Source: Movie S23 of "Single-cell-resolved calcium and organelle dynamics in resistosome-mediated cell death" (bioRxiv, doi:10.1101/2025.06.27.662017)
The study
The authors switch on an immune receptor pathway in Nicotiana benthamiana leaves and film living cells to see what happens inside them. Leaves transiently express the sensor Rpi-blb2, the helper NRC4 and a copper-inducible pathogen effector, AVRblb2. Copper solution given two days later induces AVRblb2, which activates NRC4 through Rpi-blb2; this pathway is known to trigger hypersensitive cell death.

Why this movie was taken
It is one of several following the tonoplast (vacuole membrane), here in a wide field of leaf cells after copper treatment. Top left: TPK1-mOrange2, tonoplast marker (magenta). Top right: NRC4-GFP (yellow) and plastids (cyan, probably chlorophyll autofluorescence). Bottom left: merge. Bottom right: bright field. Confocal time-lapse; the clock (h:min:s) runs from -00:09:13 to 00:39:13, so about 6.4 s per frame. Time zero is probably the paper's usual NRC4-GFP-based reference point, not copper addition; this is not stated for this movie. Cells may not all be in step. Scale bar 20 µm.

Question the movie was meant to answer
Does the tonoplast change in position, shape or signal during the response, when, and how does this relate to NRC4-GFP and the cell's bright-field appearance?

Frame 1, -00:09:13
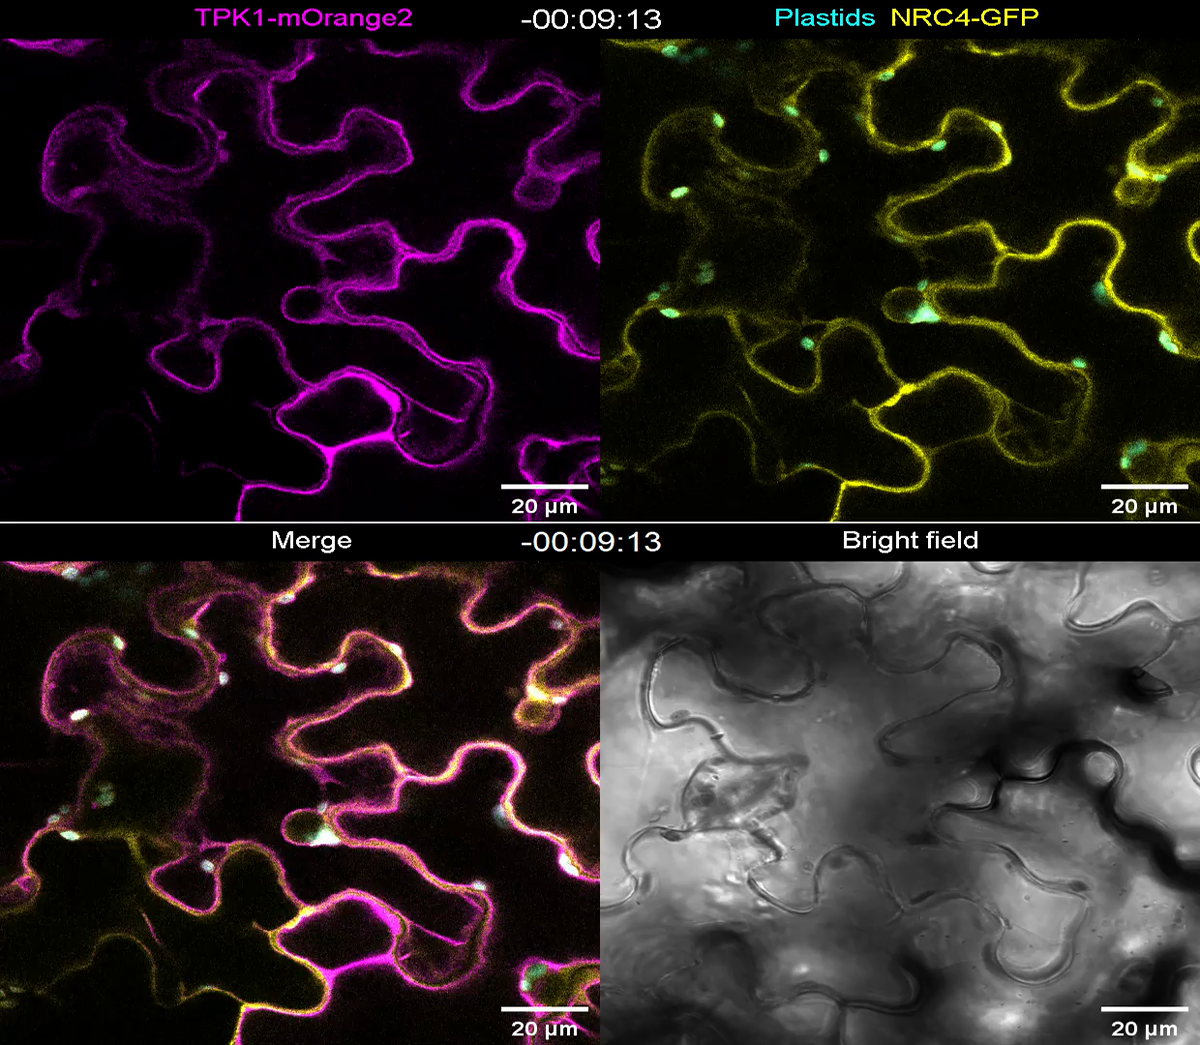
These are epidermal pavement cells, locked together by wavy walls. Each is filled mostly by a central vacuole whose turgor presses a thin layer of cytoplasm against the wall. TPK1, a potassium channel of the vacuole membrane, marks the tonoplast that keeps acidic, hydrolase-rich sap apart from that cytoplasm. NRC4 is a helper NLR. From other work, AVRblb2 sensed by Rpi-blb2 drives it to assemble into a resistosome that associates with the plasma membrane and promotes calcium entry and cell death. The experiment asks whether the tonoplast fails during that death, and at what point.

Most cells still keep their compartments separate. Paired TPK1 lines follow shared walls, one tonoplast from each neighbour, with NRC4-GFP and plastids in the narrow cytoplasm between them, while the vacuole interiors stay dark. NRC4-GFP is mostly continuous along the cell edge, without obvious puncta, although this resolution cannot separate cytosol from plasma membrane. The tonoplast also wraps rounded bulges beside plastids, probably nuclei, and a thin strand or fold crosses one lobe.

The field is not uniform. At the left, a crumpled, granular body in bright field lies where TPK1 is weak and a faint NRC4-GFP haze fills the interior, so that cell may already have collapsed. The dim cell below it could be dying or simply expressing poorly.

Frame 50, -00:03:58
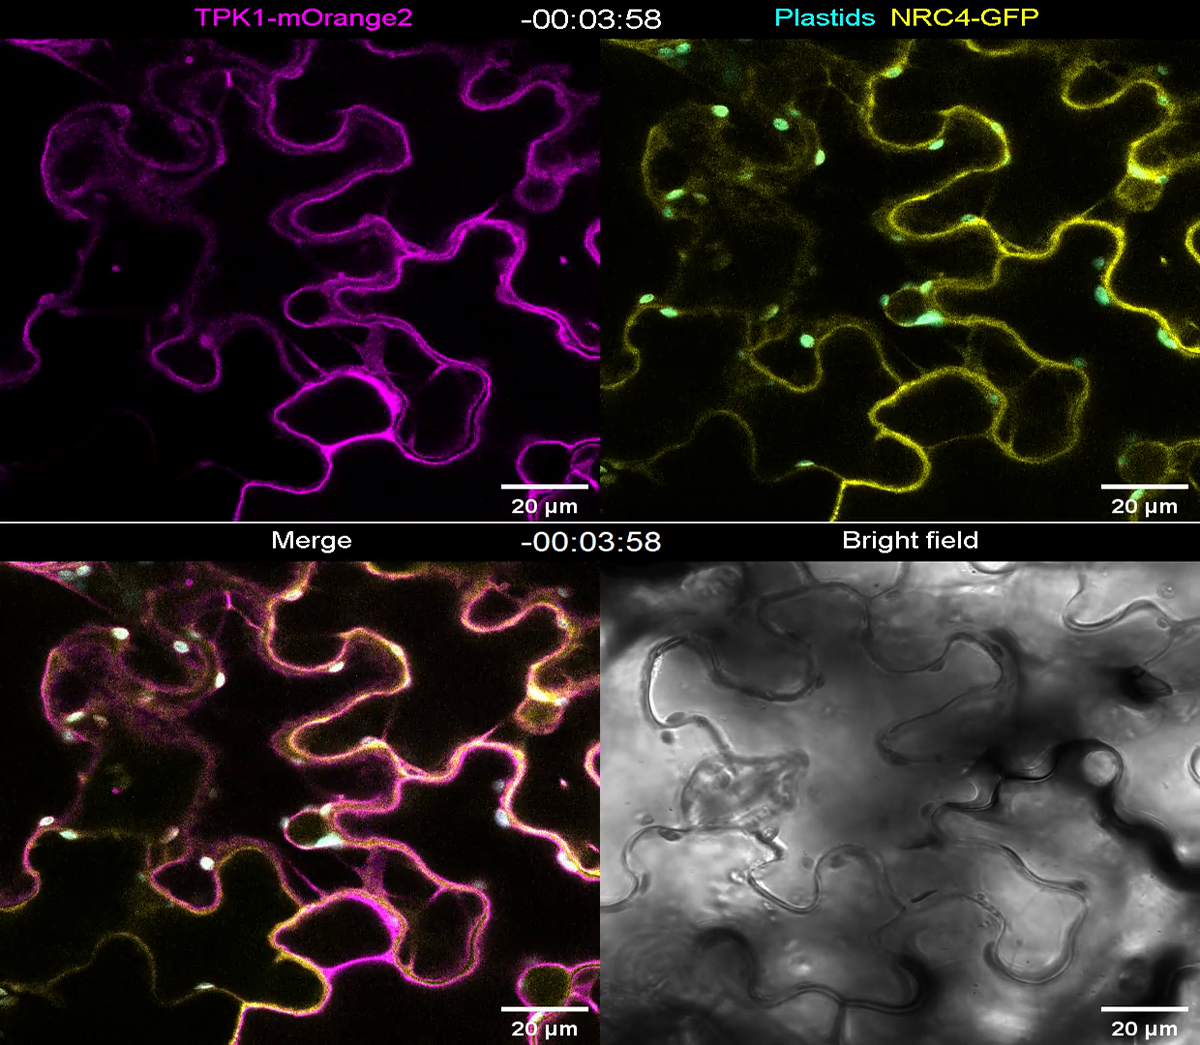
The pavement cells are still alive and actively moving cytoplasm, and the tonoplast is being remodelled without failing. The large left-hand cell is one of the most active. Its lower lobes wrap around the brightest TPK1 loop, which is part of another cell, and its own nucleus sits at their base beside several plastids. Across those lobes, thin TPK1-bounded strands appear, shift and vanish within about a minute; by now several are present, one widened into a sheet, and faint NRC4-GFP runs along some of them. The upper right-hand neighbour, which has its own visible nucleus, remodels strands too. These are probably transvacuolar strands, tunnels of cytoplasm through the vacuole that actin and myosin normally reshape. Thicker NRC4-GFP patches also come and go along the walls, as expected of streaming cytoplasm rather than lasting recruitment. NRC4-GFP remains mostly continuous, without persistent puncta, and the paired tonoplasts and dark vacuoles persist.

Plastids also shift along the cell edges beside the crumpled body, which weakens my suggestion that a cell had collapsed there; the unchanged body may be a dead cell at another depth. The dim cell below keeps its NRC4-GFP edge, so low TPK1 expression now seems likelier than death.

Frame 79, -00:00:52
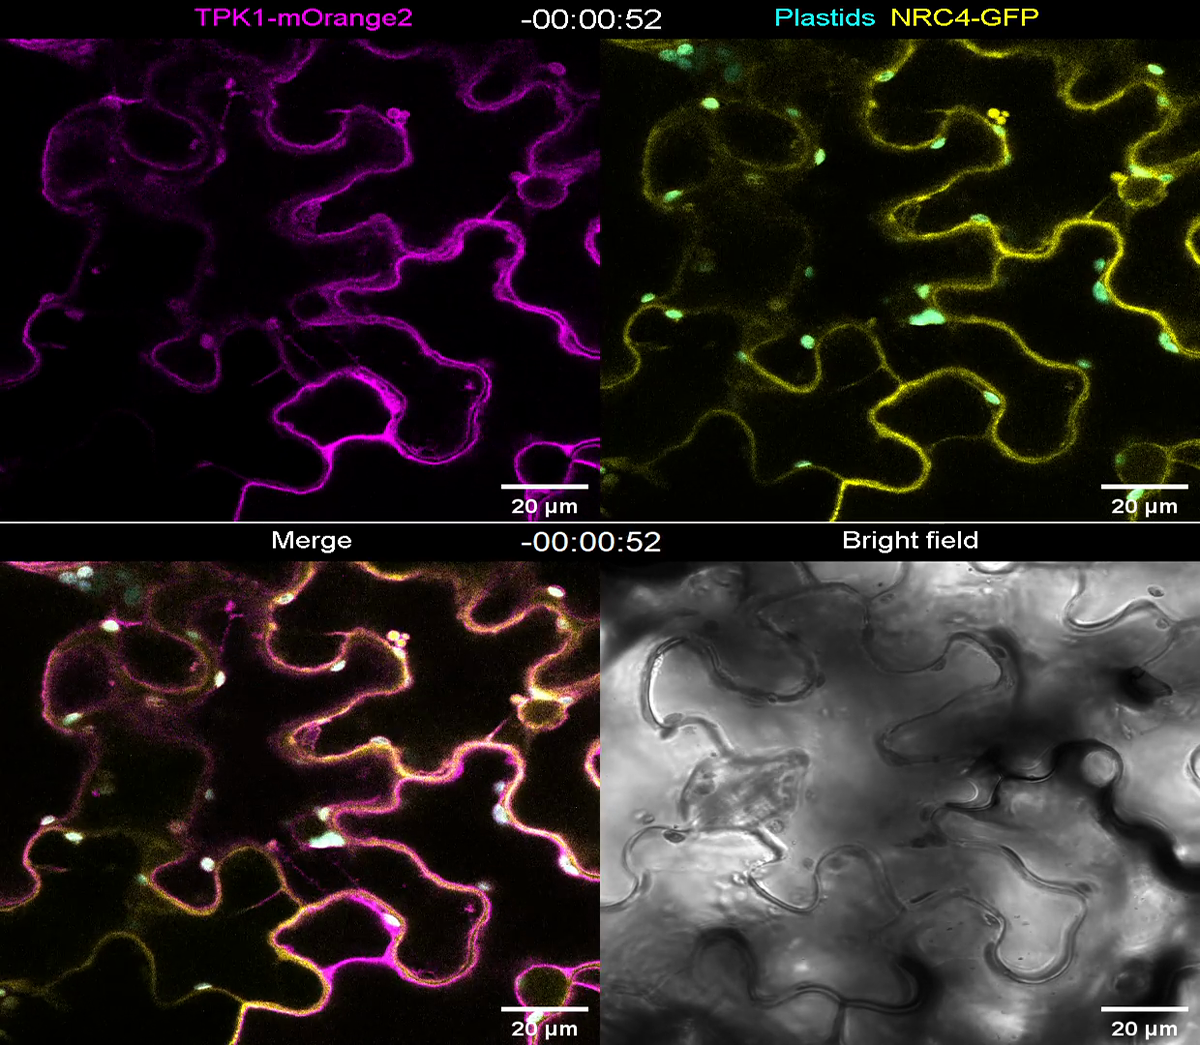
The large left-hand cell is winding down its motility. From about -03:30 to -02:00, movement of its TPK1 and NRC4-GFP signals falls sharply, to roughly a third for NRC4-GFP; the right-hand neighbour slows too but keeps about three quarters. In the left-hand cell's lower lobes the widened sheet narrows first, then the remaining strands become thin and beaded, and a rounded clump of TPK1 and NRC4-GFP collects at the strand ends near its nucleus. The outline of that nucleus also fades, so it may be starting to shrink or to leave this section. Beading together with slowing suggests failing actin support, perhaps after calcium entry: in other plant cells, high calcium halts myosin-driven streaming. No calcium or actin marker is present to test this.

The right-hand neighbour also loses strands. A long one beside its nucleus shortens to a stub, and bodies about 2 µm wide, positive for both TPK1 and NRC4-GFP, bulge from its upper lobe's wall and sit beside that nucleus. They are probably cytoplasm wrapped in tonoplast, left by retracting strands, so they are not evidence of NRC4 puncta, and ordinary strand turnover could explain them.

No vacuole has ruptured: TPK1 still lines the walls, interiors stay dark, and cell outlines hold in bright field. NRC4-GFP along the edges remains mostly continuous.

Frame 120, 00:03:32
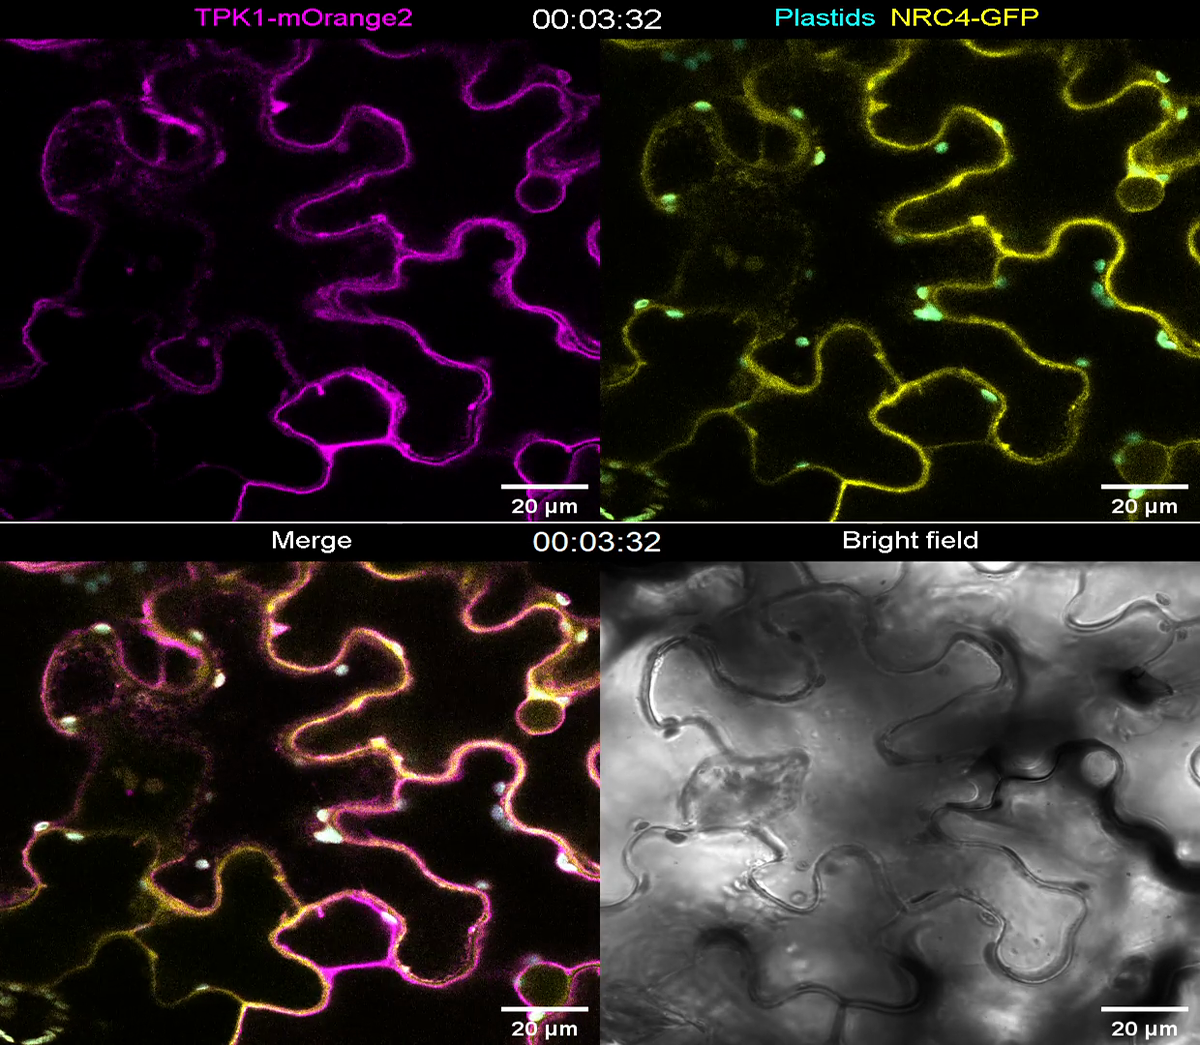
The large left-hand cell has stopped remaking its transvacuolar strands around time zero. The last beaded strands and rounded clumps near its nucleus are gone or reduced to faint remnants by about one minute. Small TPK1 rings carrying some NRC4-GFP, left on the wall of its lower-right lobe, shrink against it, and no strands replace the lost ones. The outline of its nucleus disappears by about 01:10, while the plastids that flanked it stay. The nucleus has probably shrunk, as a labelled nucleus does shortly before time zero in another movie of this study, though it could have left this section. From about two minutes, the cell's face-on layer beneath the upper-left loop and its edges begin to turn from smooth to finely speckled, in TPK1 and NRC4-GFP together. This could be cytoplasm and tonoplast breaking into patches as the cytoskeleton fails, or early NRC4 puncta; this resolution cannot tell them apart.

The right-hand neighbour differs. A strand beside its nucleus spans to the wall again before disappearing, and the rounded bodies on its upper lobe merge back into the peripheral layer by about 02:45, which supports their being cytoplasm wrapped in tonoplast.

In the lobe of another neighbour that projects into the upper-left part of the field, TPK1 brightens from about 01:40 and then forms a fold across the lobe. Vacuoles remain dark and lined by TPK1, so all of these cells are still compartmentalised.

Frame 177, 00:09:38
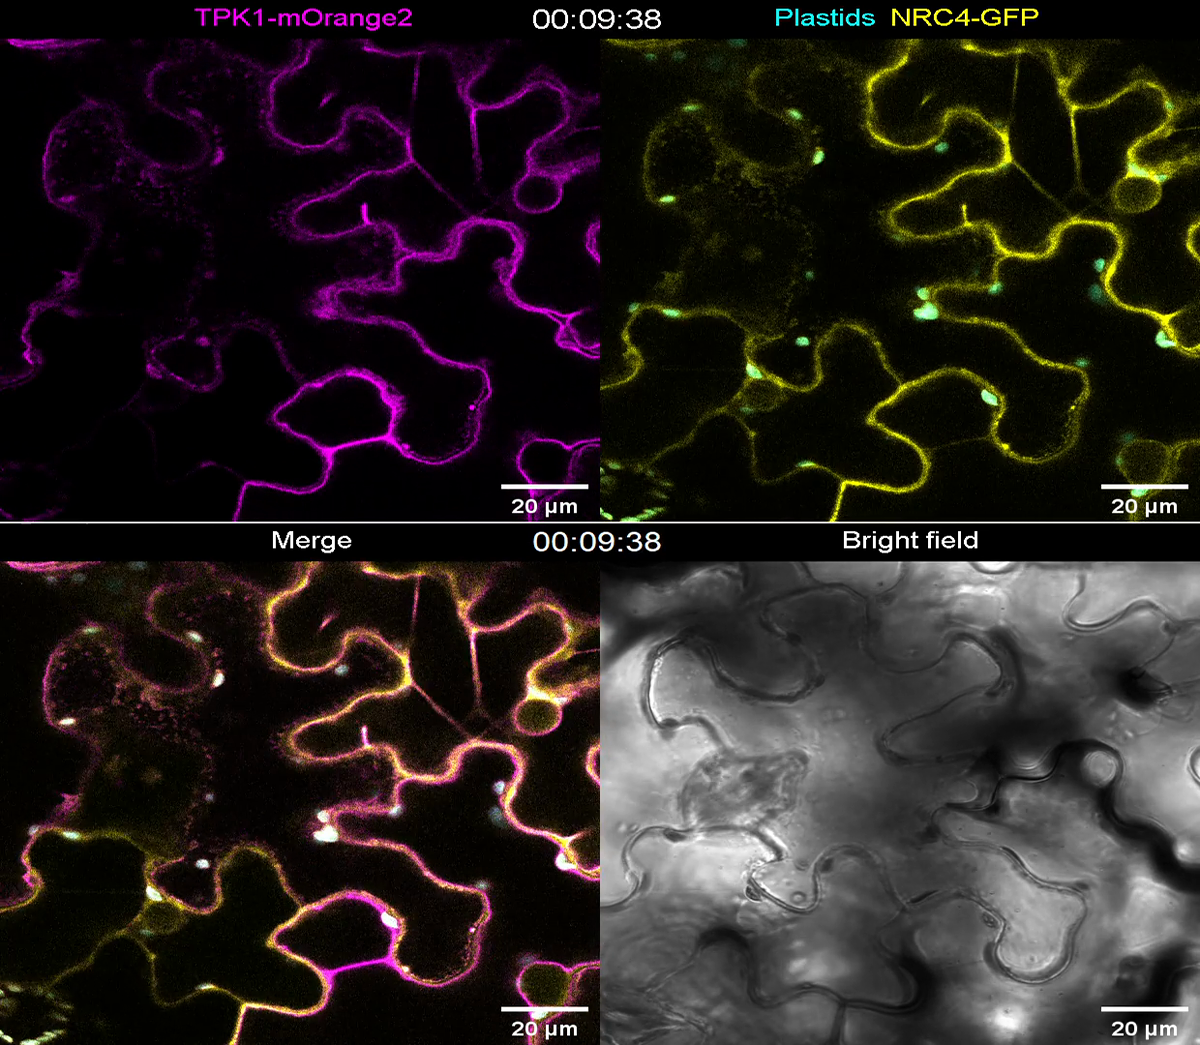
The right-hand cell is rebuilding transvacuolar strands while the large left-hand cell rebuilds none, so the two cells have parted. In the right-hand cell, new spurs and strands appear from about six and a half minutes. By the end, long straight strands span the vacuole and meet at a branched junction beside the nucleus. TPK1 lines them and NRC4-GFP runs along them, as expected of cytoplasm sleeved in tonoplast. Straight, branching strands probably need working actin tracks, so this cell is alive and motile nearly ten minutes past time zero.

The large left-hand cell has almost stopped moving. Its lobes stay empty of strands, its plastids hold still, and the speckles in its face-on layer and along its edges become coarser and stay put, with TPK1 and NRC4-GFP now matching closely. Arrested, patchy cytoplasm over a broken-up tonoplast would look like this. NRC4 puncta may lie among the speckles, but matching TPK1 means that they cannot be singled out. Its vacuole is still dark and its walls hold in bright field, so arrest comes without visible rupture.

In the neighbour's lobe at the upper left, the TPK1 fold spreads into a patch, shrinks and is gone by about eight and a half minutes, so it was reversible remodelling in a living cell.

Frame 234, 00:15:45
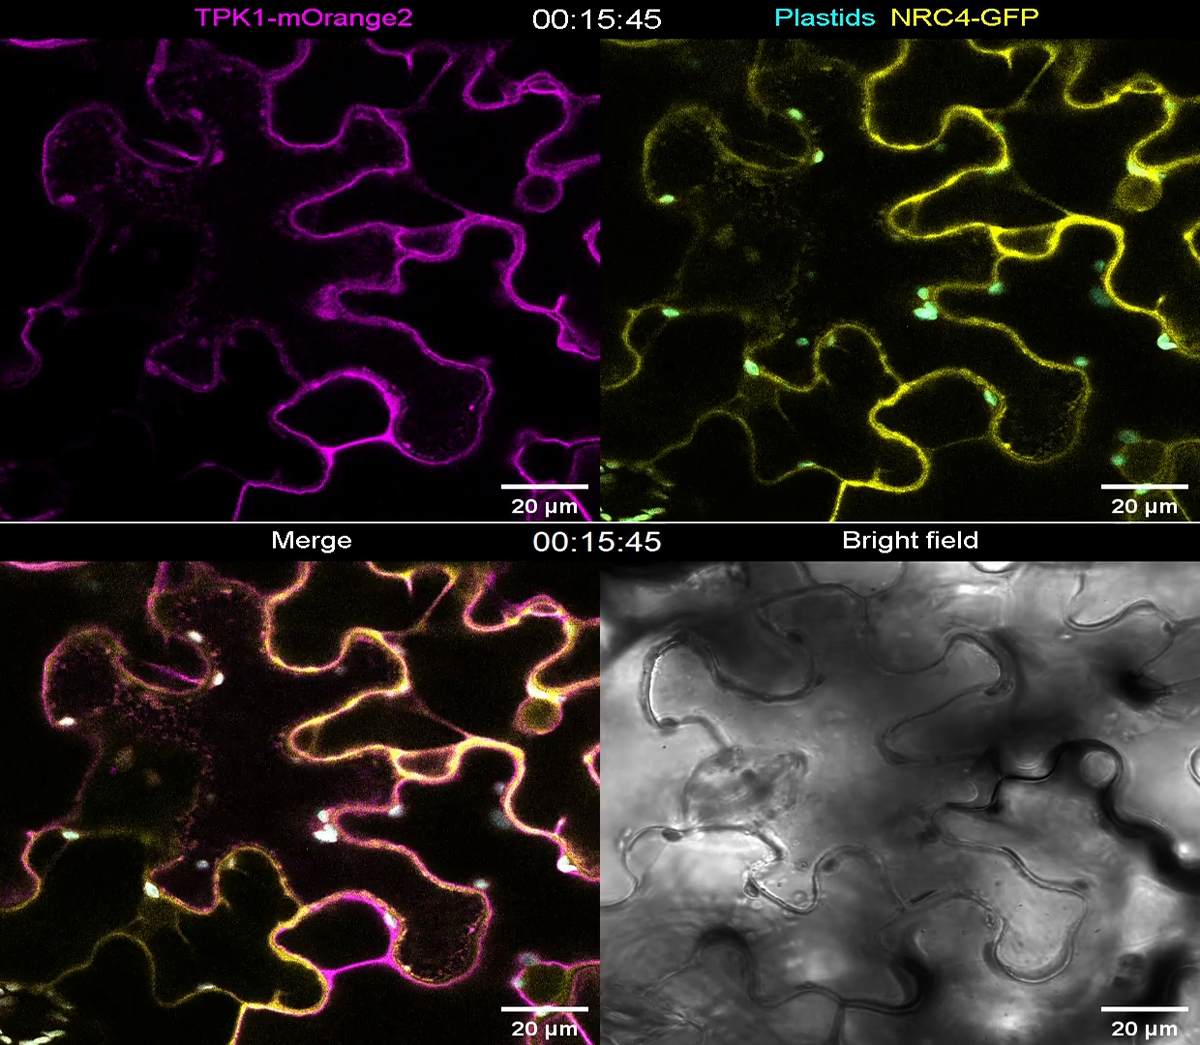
The living cells keep turning their transvacuolar strands over, while the large left-hand cell stays arrested. In the right-hand cell, the branched network swings against the walls or thins away within about three minutes and the vacuole stays almost clear for roughly two more. By the end, new TPK1-lined strands carrying NRC4-GFP span it again. Along its lower wall, a layer of tonoplast and cytoplasm lifts off as a lens-shaped pocket, probably a sheet cutting off part of the vacuole in this optical plane. The poorly TPK1-expressing cell below also remakes strands, which supports its being alive.

The large left-hand cell rebuilds nothing: its lobes stay free of strands, its plastids hold still, and its speckled band persists without clearly brightening. Because this layer was smooth before time zero, the speckles are a real change in its cytoplasm and tonoplast and not just a face-on view, but TPK1 and NRC4-GFP still match, so they cannot be called NRC4 puncta. In the neighbouring lobe at the upper left, a TPK1-rich fold returns late with little NRC4-GFP, so it is probably a tonoplast fold holding little cytoplasm.

Vacuoles stay separate and bright-field outlines hold: nearly sixteen minutes past time zero, no tonoplast rupture is visible.

